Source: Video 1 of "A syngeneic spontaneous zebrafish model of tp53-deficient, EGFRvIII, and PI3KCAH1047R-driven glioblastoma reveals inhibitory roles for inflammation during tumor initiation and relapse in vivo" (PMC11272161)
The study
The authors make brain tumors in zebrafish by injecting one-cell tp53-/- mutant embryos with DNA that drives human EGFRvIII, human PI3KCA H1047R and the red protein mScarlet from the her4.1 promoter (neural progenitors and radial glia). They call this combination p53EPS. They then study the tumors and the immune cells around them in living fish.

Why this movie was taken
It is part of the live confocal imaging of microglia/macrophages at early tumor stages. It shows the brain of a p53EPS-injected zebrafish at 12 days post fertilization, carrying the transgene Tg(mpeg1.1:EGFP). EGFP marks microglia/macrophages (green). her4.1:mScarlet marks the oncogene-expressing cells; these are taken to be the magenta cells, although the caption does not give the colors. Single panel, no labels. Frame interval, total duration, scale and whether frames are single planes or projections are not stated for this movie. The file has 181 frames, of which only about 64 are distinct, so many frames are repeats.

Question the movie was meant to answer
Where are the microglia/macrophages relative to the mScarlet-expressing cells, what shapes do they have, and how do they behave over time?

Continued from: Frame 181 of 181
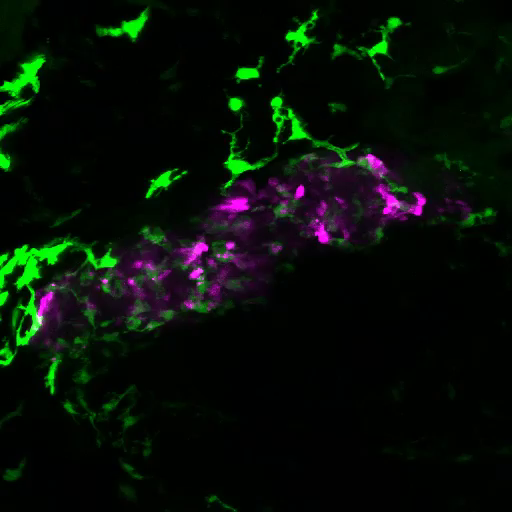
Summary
Microglia/macrophages (mpeg1.1:EGFP) keep probing a lesion of oncogene-expressing cells (her4.1:mScarlet, by assumption) that largely holds its form. They extend and retract processes, probably by actin remodelling, and sometimes move the cell body after a process makes contact. Real times are unknown, so I give frames; only 31 images differ, one every six frames.

In frame 1, bright branched cells lie over the near end and along the margin. In frames 13–19, a far-end cell hooks bright mScarlet cells and lets go. By frame 55, an elongated cell has left its long-held mScarlet body, which remains intact. In frames 85–121, near-end cells withdraw from the mass, crawl along its edge and gather at the tip. From about 73, small mScarlet dots lie on fainter EGFP profiles; by 127 one sits inside a round EGFP cell, and that cell and others still carry mScarlet at 181. In frames 163–181, margin cells drop and rebuild contacts, and EGFP covers then partly releases the tip mScarlet cell. Strongly labelled mScarlet area halves between frames 19 and 181 while the largest bright cells persist; bleaching, lower expression and cell loss cannot be separated.

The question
The movie answers partly. Position is clear: bright microglia/macrophages lie around the lesion, along its margin and at its tip, and some reach onto it, while fainter profiles sit among the mScarlet cells (frames 1, 85, 139, 181). Shapes are mixed and interchangeable: branched, spindle, compact and rounded (frames 1, 55, 85, 181). Behavior is mostly repeated, reversible contact, shown by probing in 13–19, release by 55, redeployment in 85–121 and cradling without uptake of a lower-border tumor cell in 163–181. Uptake of small mScarlet fragments is probable: dots stay enclosed by EGFP from 127 to 181 and one dims by about 40% (127–133). No whole bright mScarlet cell is clearly engulfed. Unknown depth and timing prevent proving enclosure or measuring speeds.

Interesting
1. The EGFP cells carrying mScarlet inside the mass are fainter and often rounder than the bright branched cells that touch and release tumor cells (127–181). They could be a distinct macrophage population, microglia that have turned phagocytic, or deeper cells. Confidence is moderate for carried fragments, low for a separate population. Test with z-stacks, an acidic-compartment dye, microglia-specific markers and lineage tracing. Brief, non-engulfing contacts also occur when zebrafish microglia meet transplanted human glioblastoma cells [PMC5124743].

2. Hollow tips and cell bodies appear without visible mScarlet, both at the lesion (55–61) and away from it (139, 181). They could be phagosomes holding unlabelled neuronal debris or digested cargo; tip phagosomes carried to the soma are known in zebrafish microglia [PMC9674339]. Confidence is moderate for vacuoles, low for cargo. Test with an apoptosis reporter and labelled neurons.

3. Bright branched cells largely leave the near-end interior and collect at its tip and edge (85–121, 181), sometimes after touching another cell. Local cues or cell-to-cell contact may guide them. Confidence is high for redistribution, low for cause. Test by 3D tracking, comparison with control brains, and blocking candidate chemokine or purinergic signals.

